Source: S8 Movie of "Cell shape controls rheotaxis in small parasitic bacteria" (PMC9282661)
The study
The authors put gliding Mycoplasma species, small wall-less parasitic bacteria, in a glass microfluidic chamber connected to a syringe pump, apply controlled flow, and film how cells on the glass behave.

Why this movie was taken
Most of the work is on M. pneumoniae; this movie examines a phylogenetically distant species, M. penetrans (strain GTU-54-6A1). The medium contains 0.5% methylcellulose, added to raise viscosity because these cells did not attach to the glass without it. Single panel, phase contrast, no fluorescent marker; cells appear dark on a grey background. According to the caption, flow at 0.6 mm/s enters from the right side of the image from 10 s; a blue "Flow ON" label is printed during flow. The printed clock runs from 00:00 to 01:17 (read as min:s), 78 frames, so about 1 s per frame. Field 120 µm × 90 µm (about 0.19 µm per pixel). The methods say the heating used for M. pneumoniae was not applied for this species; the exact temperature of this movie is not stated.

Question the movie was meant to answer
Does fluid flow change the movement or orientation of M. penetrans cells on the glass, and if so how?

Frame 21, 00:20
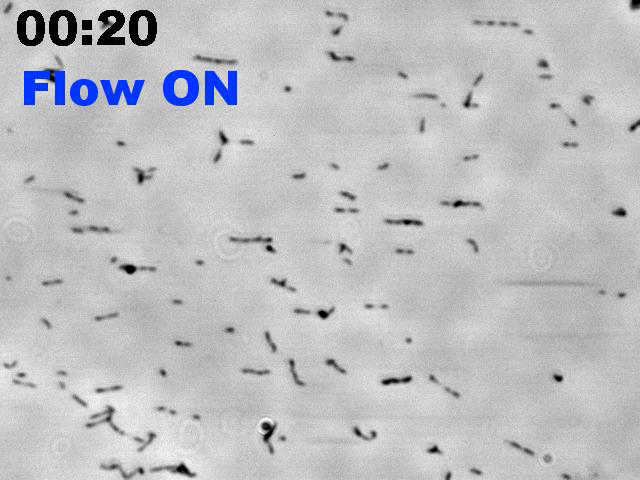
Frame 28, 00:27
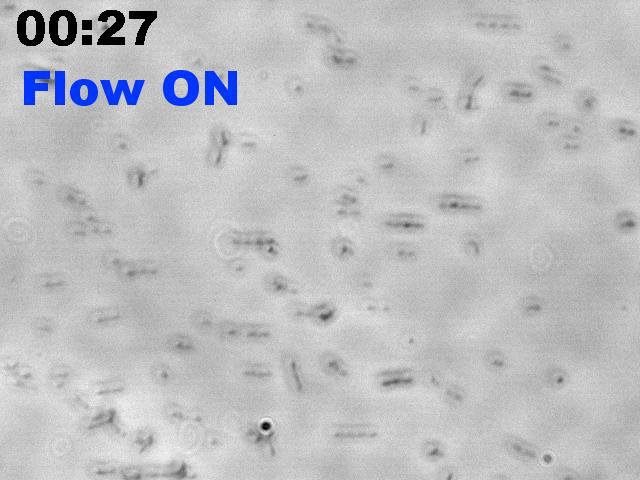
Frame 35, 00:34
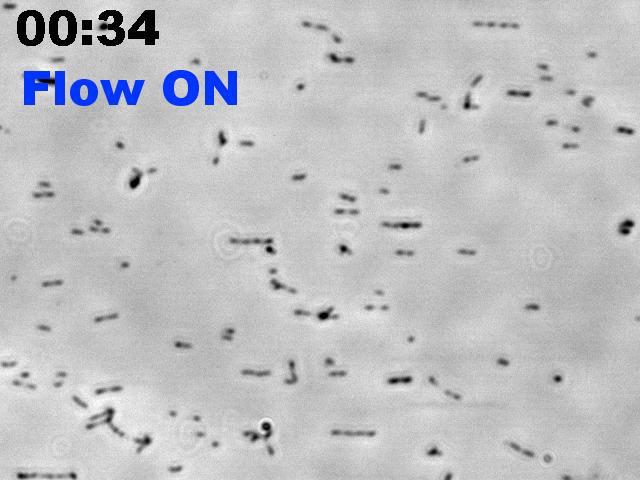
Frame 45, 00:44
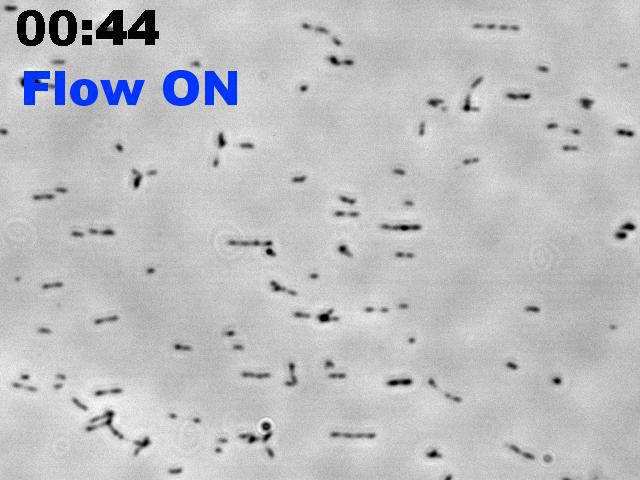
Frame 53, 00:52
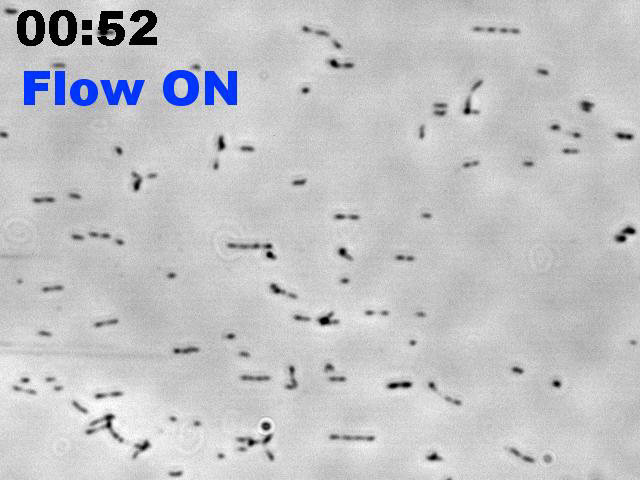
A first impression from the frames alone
Two cells apparently joined by a thin thread swing as a unit under flow, then the downstream cell closes on its partner. Seen: a faint thin line runs between two small cells about 4-5 µm apart, both before flow and during it (clear at frames 18-23 and again at 58-67). Between frames 23 and 25 the downstream cell shifts sideways while the upstream cell stays put and the separation changes little, so the pair rotates toward the flow axis as if linked. Both cells then stay almost still for about 25 s. From about frame 52 both creep upstream. The downstream cell speeds up until the two are about 1.5-2 µm apart at frames 73-75. It then nearly stops, while the upstream cell jumps ahead by roughly 1 µm by frame 78. Inference: a membrane thread or unfinished division bridge could carry the drag load between siblings, making one the anchor of the other. The late approach could be motor-driven gliding, retraction of the thread, or both. The notes mention only that cells close on slower neighbours.

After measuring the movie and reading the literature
One thread-linked bacterial pair swings in flow
In one pair of small wall-less bacteria that appears joined by a barely visible thread, flow swung the downstream cell round its upstream partner in a single second, and about half a minute later the downstream cell moved up to it.

Mycoplasma penetrans glides with its tip leading, and flow turns a cell because its loose rear is dragged round an attached front. Do two cells joined by a thread do the same? This rests on one swing in one pair, and the tests that would settle it (membrane dye, electron microscopy, cutting the thread) cannot be run here.

Before flow, a downstream cell (A) and an upstream cell (B) sit 4.3 µm apart. A faint tail from B toward A is far above lines drawn from B in other directions. Whether it reaches A is less sure. Before flow the line fades to background short of A, so the first reader's continuous thread before flow is not confirmed. In flow, gap contrast is 5.7 to 8.9, above most control lines, and it reaches A by eye at frames 24-25.

The swing is clear. In one second A moved 2.4 µm across the flow and 0.8 µm with it, while B moved 0.2 µm. A straight downstream step would have put them 7.15 µm apart; they ended at 4.63. Geometry alone is only moderate evidence, since 8.6% of random headings keep the distance as well, and a taut string should not have shortened by 7%. The stronger sign is B's tail, which stayed turned toward A through 13 s of flow and then turned with it. I put a physical link during the swing at 80%. A large rod upstream shifted in the same frame, but only 2 of 113 settled sites were vacated, so this was no general flow pulse.

Nothing shows the link still acting later. Both cells then stay still for over 20 s, and A may have re-attached at once. During the approach their speeds are not positively coupled once the trend is removed (-0.15, and -0.62 including B's last move). A first heads away from the line to B, at speeds ordinary for this field and for the paper's room-temperature gliding. Gliding explains it; thread shortening in the last seconds is not excluded. B's 0.8 µm move after contact is confirmed, cause unknown.

The thread's nature is inferred. In the no-flow movie one pair separates from 2.0 to 2.9 µm with a faint line between, and a second thread-joined group in this movie did not swing. A division bridge fits gliding-driven cytokinesis in a related species; one long cell or a polymer strand also fits. A single filament swings at frame 30.

The source paper, nearest in kind, describes the single-cell weathervane. Only the two-body example is added.

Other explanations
1. Unlinked cells: A slips, is deflected and re-lands (about 15%). For: weak line near A, 8.6% geometric chance, no later speed coupling, neighbour rod displaced in the same frame. Against: B's tail turning with A.
2. One long cell with two swollen ends (about 25%, overlaps the link claim). For: a single curved filament swings at frame 30, and a bent chain or filament rearranges at frame 25. Against: A and B move independently later.
3. Phase halo or compression artefact (about 5%). Against: rotated controls near zero; line turns with the pair.
4. Thread shortening draws A in (about 15%). For: separation falls, and in frames 67-75 A heads 28-31 degrees, nearer B (43-48). Against: early heading misses B, ordinary speeds.
5. Strand of methylcellulose or debris (about 15%): cannot be excluded.

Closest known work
PMC9282661 (opened): nearest. Same: rear swings about an upstream attachment under flow. Differs: one cell. What is left as new is a single example of two bodies about 4.8 µm apart doing it.
PMC10032539 (opened, passages): T. cruzi dragged by flow but held by about 40 nm extensible membrane nanotubules. Differs: eukaryote, tether to surface.
PMC8475190 (opened, passages): motility seems the primary force for cytokinesis in M. pneumoniae (citing Hasselbring 2006). Differs: no flow, no swing.
PMC4923136 (opened, passages): organelle duplication and division in M. pneumoniae; no tethered pair in the passages.
PMC3683016 (not opened, abstract only): E. coli pili extend and contract under flow.

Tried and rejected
Phase-correlation drift replaced by median cell displacement plus local reference. Fixed side-band contrast unusable once the cells are close. Field-wide search for linked pairs mixed in touching cells and chains, so no prevalence. First jump search missed this known swing and was discarded. The relaxed search recovered it among four distinct events: frame 17 is gliding cells crossing, frame 25 a bent chain or filament rearranging, frame 30 a single filament swinging. So 1 of 4 was a thread-linked pair. Speed coupling was tested and not found after the swing; a field-wide flow pulse was tested and not found.

